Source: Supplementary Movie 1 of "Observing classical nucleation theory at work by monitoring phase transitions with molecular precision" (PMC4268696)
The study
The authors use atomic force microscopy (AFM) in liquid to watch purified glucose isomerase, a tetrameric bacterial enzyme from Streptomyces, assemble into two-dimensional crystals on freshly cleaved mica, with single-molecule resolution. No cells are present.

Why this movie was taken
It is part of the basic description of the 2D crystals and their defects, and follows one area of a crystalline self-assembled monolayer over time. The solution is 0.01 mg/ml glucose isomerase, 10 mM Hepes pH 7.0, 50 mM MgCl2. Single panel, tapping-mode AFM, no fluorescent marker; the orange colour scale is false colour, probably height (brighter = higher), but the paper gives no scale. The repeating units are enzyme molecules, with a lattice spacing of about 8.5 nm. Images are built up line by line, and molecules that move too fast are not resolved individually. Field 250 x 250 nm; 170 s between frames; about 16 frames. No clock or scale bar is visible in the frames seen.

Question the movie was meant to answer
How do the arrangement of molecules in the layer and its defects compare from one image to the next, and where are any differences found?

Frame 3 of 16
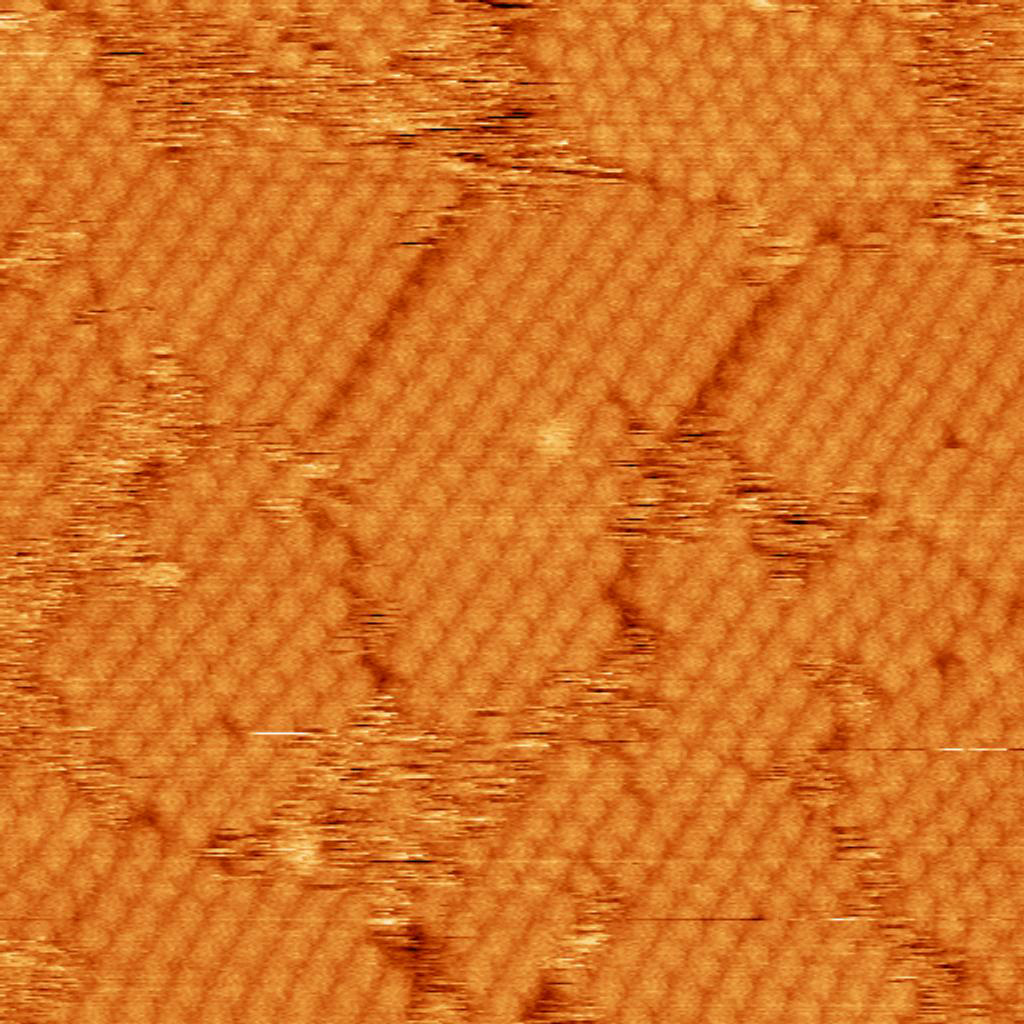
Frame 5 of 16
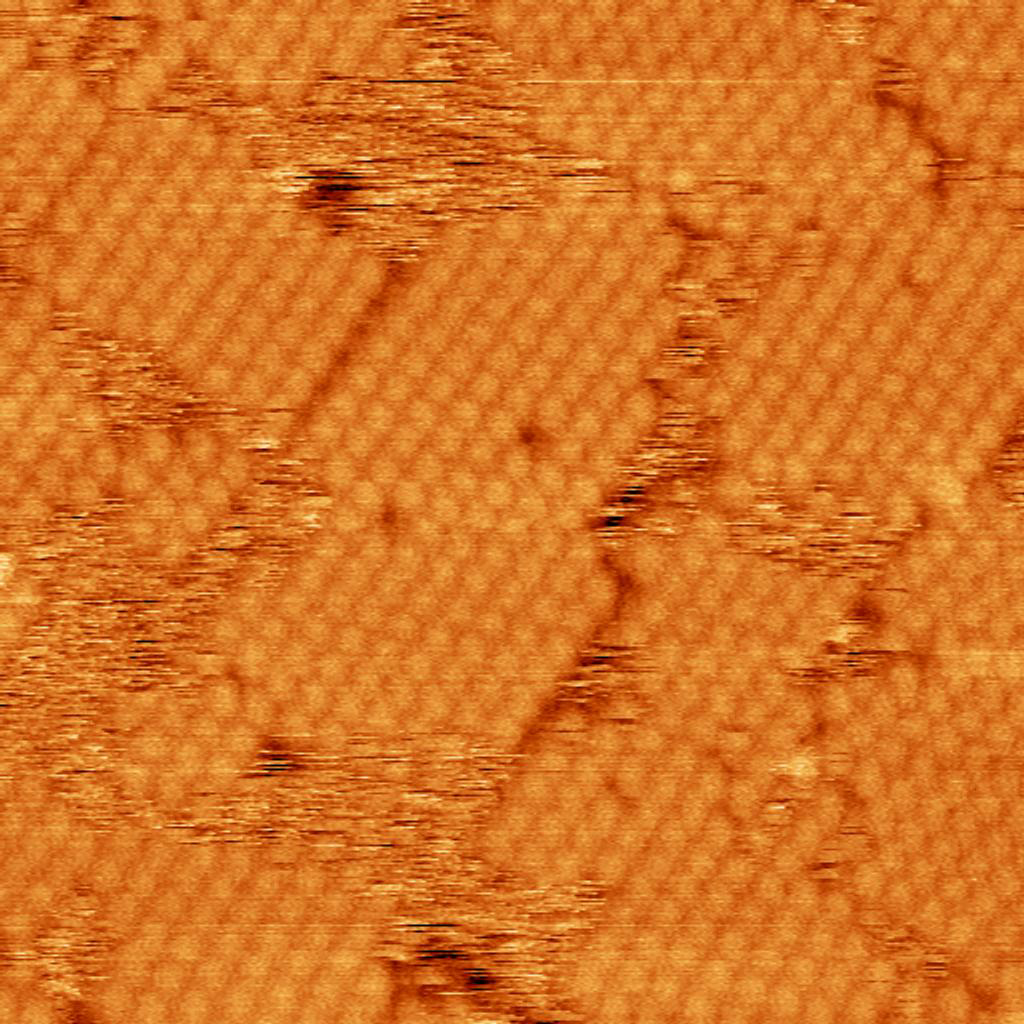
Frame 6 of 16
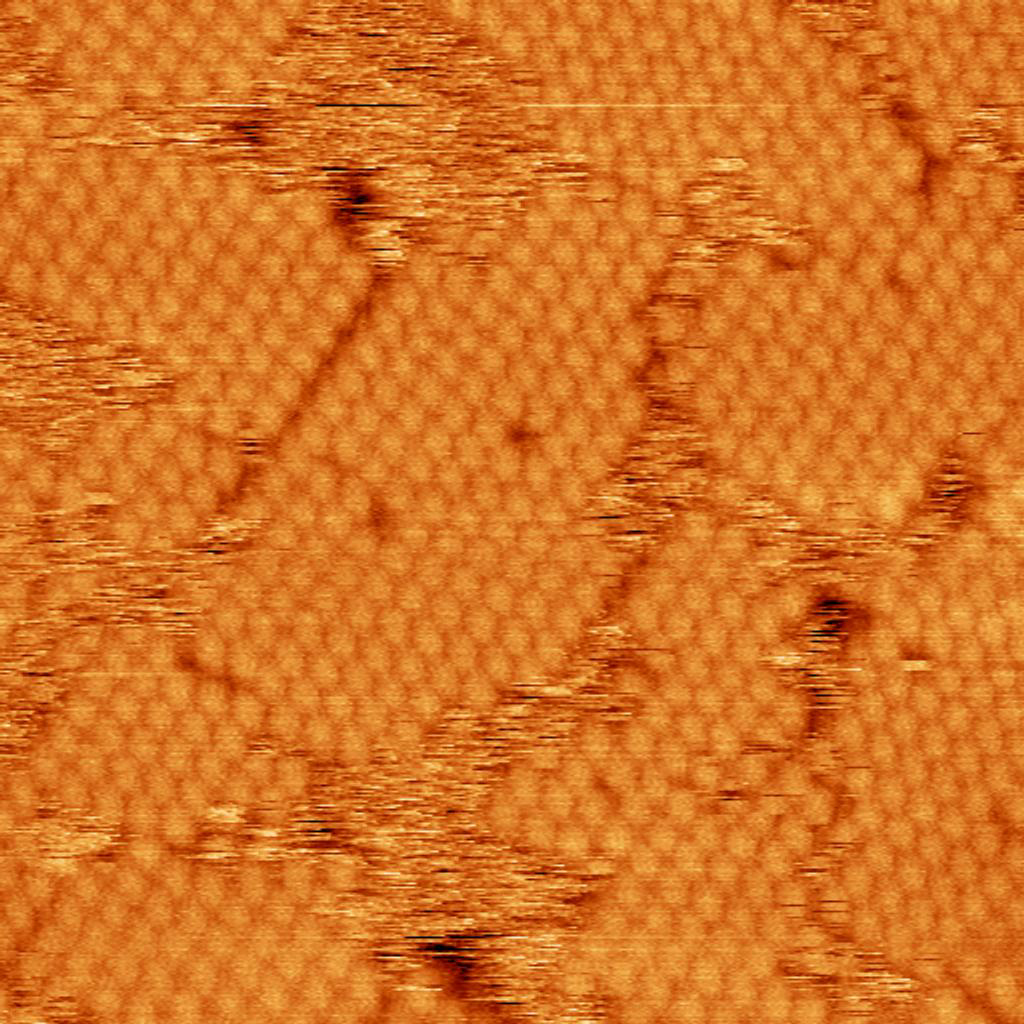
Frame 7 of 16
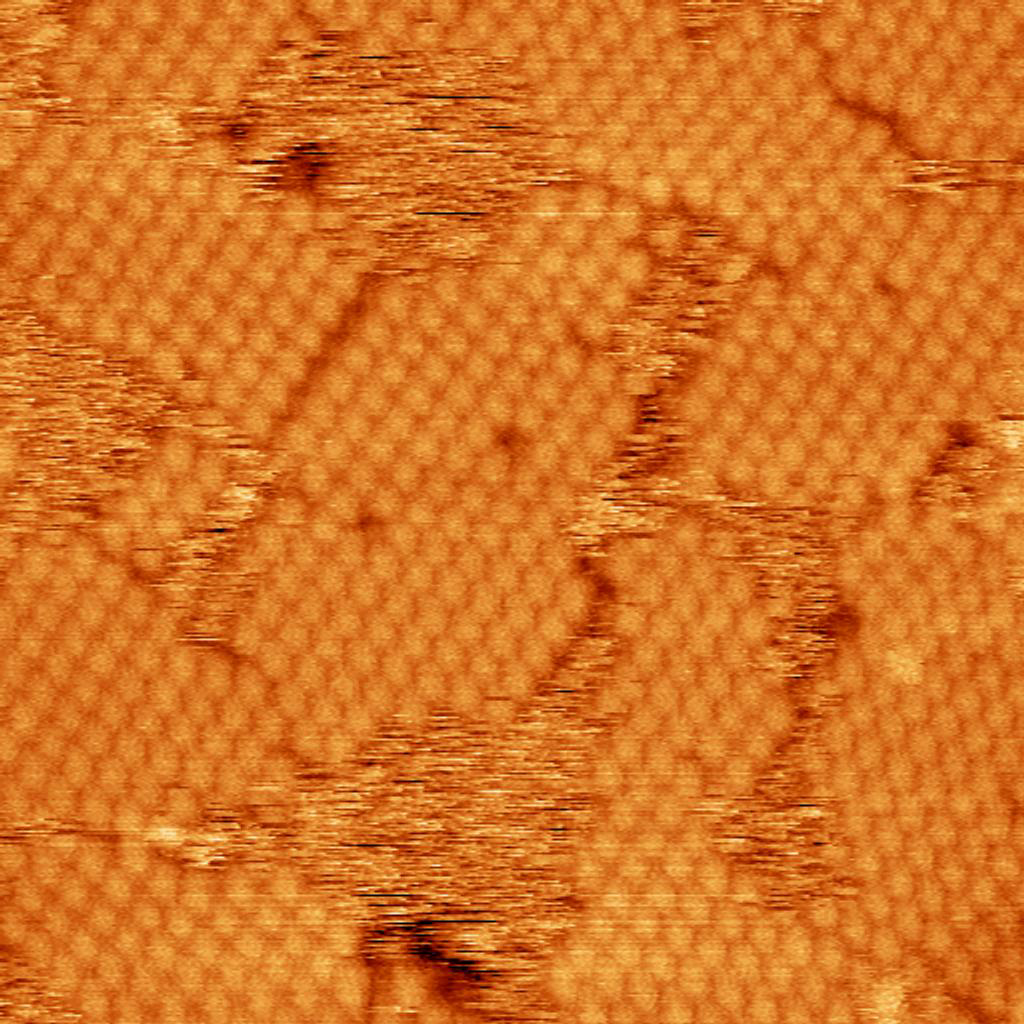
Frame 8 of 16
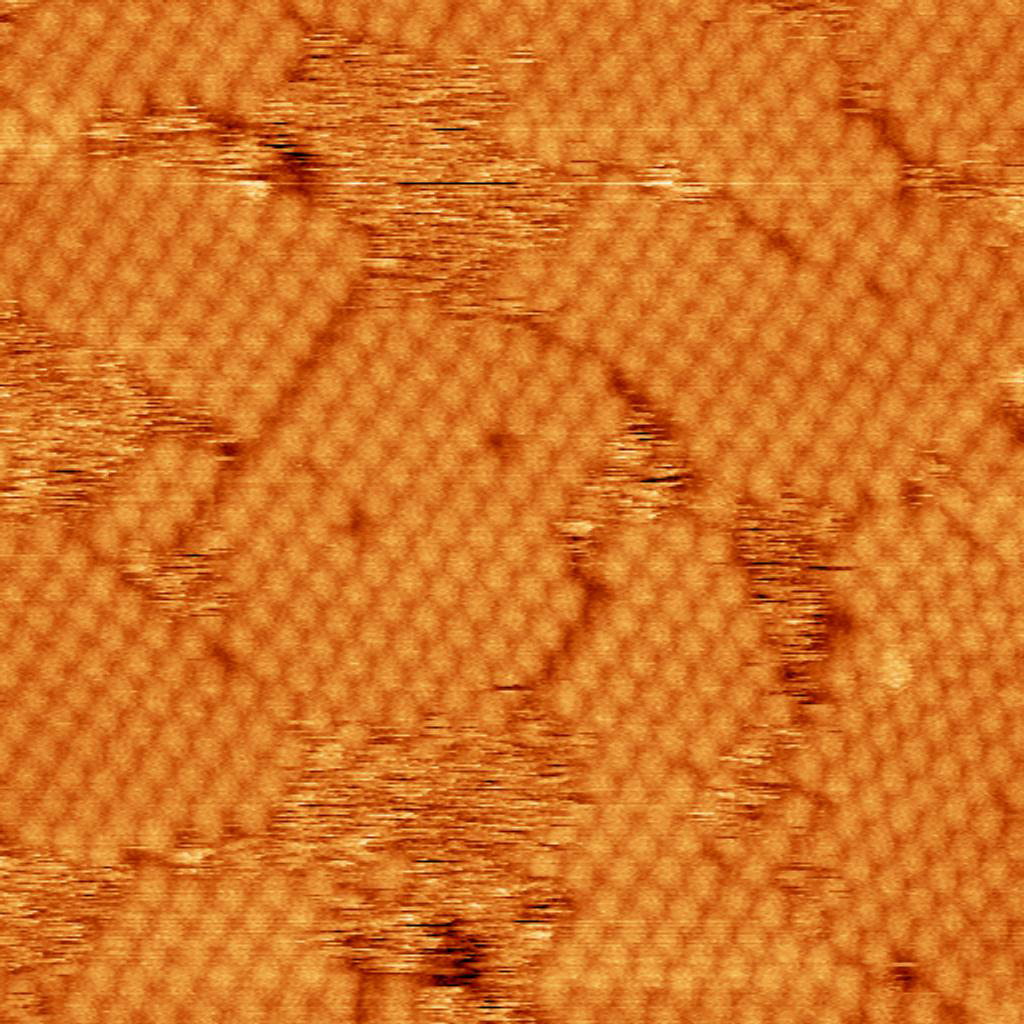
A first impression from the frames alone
A lattice site passes through a tall state both before emptying and after recapture, and never returns to normal height. Seen: the site has ordinary height in frame 2, is tall in frame 3, empty in frames 4-12, tall in frames 13-15 (cut off partway down in frame 15) and empty again in frame 16. The protrusion and the pit coincide after drift. Inference: a raised, poorly bound pose could be an intermediate on both the release and capture paths, and six packed neighbours may block the final seating step. A changed mica site, a misoriented tetramer or a damaged molecule could also explain why it never seats. The repeat at one address is what makes it unusual, since a random adsorbed particle should not return to the same site.

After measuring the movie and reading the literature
Over-tall molecules come and go at crystal holes
In a one-molecule-thick enzyme crystal, 2 of 3 enclosed holes left by missing molecules were at times occupied by a roughly molecule-sized object that stuck up too high and then left, and one of those two holes later held a molecule of normal height.

Cause and mechanism are untested: heights are uncalibrated, frames are 170 s apart, and only three sites show the effect.

The movie follows a nearly complete monolayer of glucose isomerase. The reported site is real. It is normal in frames 1-2, +96 colour units above its neighbours in frame 3, empty in frames 4-12, +102 and +78 in frames 13-14, cut from tall to empty in frame 15, and empty in frame 16. The switch in frame 15 takes one or two rows. Surroundings support one address, with only pair 4-5 ambiguous.

It is not unique. A second site in another domain is empty in frames 2-5, briefly tall within frame 6, tall in frames 7-10, empty in frames 11-12 and normal in frames 13-16. Of three enclosed vacancies, two showed the tall state; five shallower or boundary pits showed none. In the main movie the next state after tall was empty in 4 of 4 episodes; the state before was empty in 3 and normal in 1. So release through a tall state rests on one event across an unobserved gap, and 'never returns to normal' fails at the second site unless a row slipped into it.

Supplementary Movie 2 speaks against a simple dead end. A site beside a vacancy is tall in frame 33 and again in 36-37, and each time is next seen near normal height, 2 of 2. The enclosed sites and the site with a gap beside it therefore differ in outcome, but three sites cannot show that free space is the reason.

The tall object stands out by 85-115 units, against at most 53 for any neighbour, and its excess is 8.8-10.5 nm wide, about one lattice site. It is noisier than all neighbours in frame 14 and most in frame 8, and off-centre by up to 1.8 nm in frame 9. Under a linear colour scale the excess is at most 2.3 nm, small for a rigid second layer (inference). A tetramer in a raised or wrong orientation fits best, since the authors say molecules adsorb randomly and must rotate to join. A flattened admolecule, damaged protein and action of the tip remain open.

The paper reports attachment, detachment and vacancies; its five main figures and Supplementary Figs 1, 6 and 9 do not describe tall occupants. The nearest paper opened reports changing occupancy of interstitial annexin V trimers. What is left is a small, real, three-site observation.

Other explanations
(a) Raised pose as a genuine intermediate on the way to or from normal seating: 0.2. For: Movie 2, normal-tall-normal twice; f2 to f3 at site 1. Against: 0 of 4 main-movie episodes went tall to normal; 170 s gaps can hide emptying in either movie.
(b) Admolecule perched over the hole or on a molecule, flattened by the tip: 0.2. For: uncalibrated height, Movie 2 return to normal, off-centre frames, some extra jitter. Against: excess at most ~2.3 nm under the linear bound.
(c) Damaged protein or a 3.5-4 nm lattice-less aggregate (Supp. Fig. 6): 0.1. Against: similar height and width at two sites.
(d) Altered mica at one address: below 0.03 alone. Against: same state at a second site that later appeared normal.
(e) Tip removing or depositing molecules: not excluded as the trigger; switches happen within one or two rows under the tip. The authors minimised force and show damage only at raised settings.
(f) Drift or wrong-site matching: unlikely; pair 4-5 alone is ambiguous.

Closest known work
PMC9778525 (nearest, opened in passages): annexin V 2D crystals by HS-AFM; height at one position varies in time as non-p6 trimers are missing or change position. Same: site-resolved occupancy change in a 2D protein crystal. Differs: interstitial guest trimers on a bilayer. Left as new: an over-tall state, distinct from both empty and normal, at lattice vacancies.
PMC4268696 (source, opened): attachment, detachment, vacancies, random adsorbed orientation; not the tall state.
PMC8851477 (passages): glucose isomerase 3D nucleation; nothing on misfit occupants in what was returned.
PMC9799019 (abstract passages): hopping vacancies in colloidal crystals.
PMC13088367, PMC5343934: openings in search results only, not opened.
Rejection of misoriented molecules in crystal growth is a general idea known to me, not retrieved here.

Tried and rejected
Went against my first reading: Movie 2 tall sites returned to near-normal, 2 of 2, so 'off-pathway, must leave first' was withdrawn. The claim that tall sites scan as steadily as neighbours was narrowed: f14 and f8 are noisier. 'One tetramer wide' was narrowed to one site wide.
Failed measurements: first lattice fit in f3, f5, f9 (replaced by); Movie 2 lattice fit in f32-35 (replaced by pit-relative reading); bright-blob lists dominated by grain boundaries; the automatic catalogue missed f3 and f15 at site 1.
Rejected: colour clipping (tall ~500-540, 99.9th percentile ~575-612); 'never returns' as a rule.
Cannot be run: row slip by a whole lattice step filling site 2 between f12 and f13 looks the same as refilling; scan direction in this movie is not stated, so the order within f15 is not fixed, though both orders end empty. Searches found no report of tall occupants of vacancies.

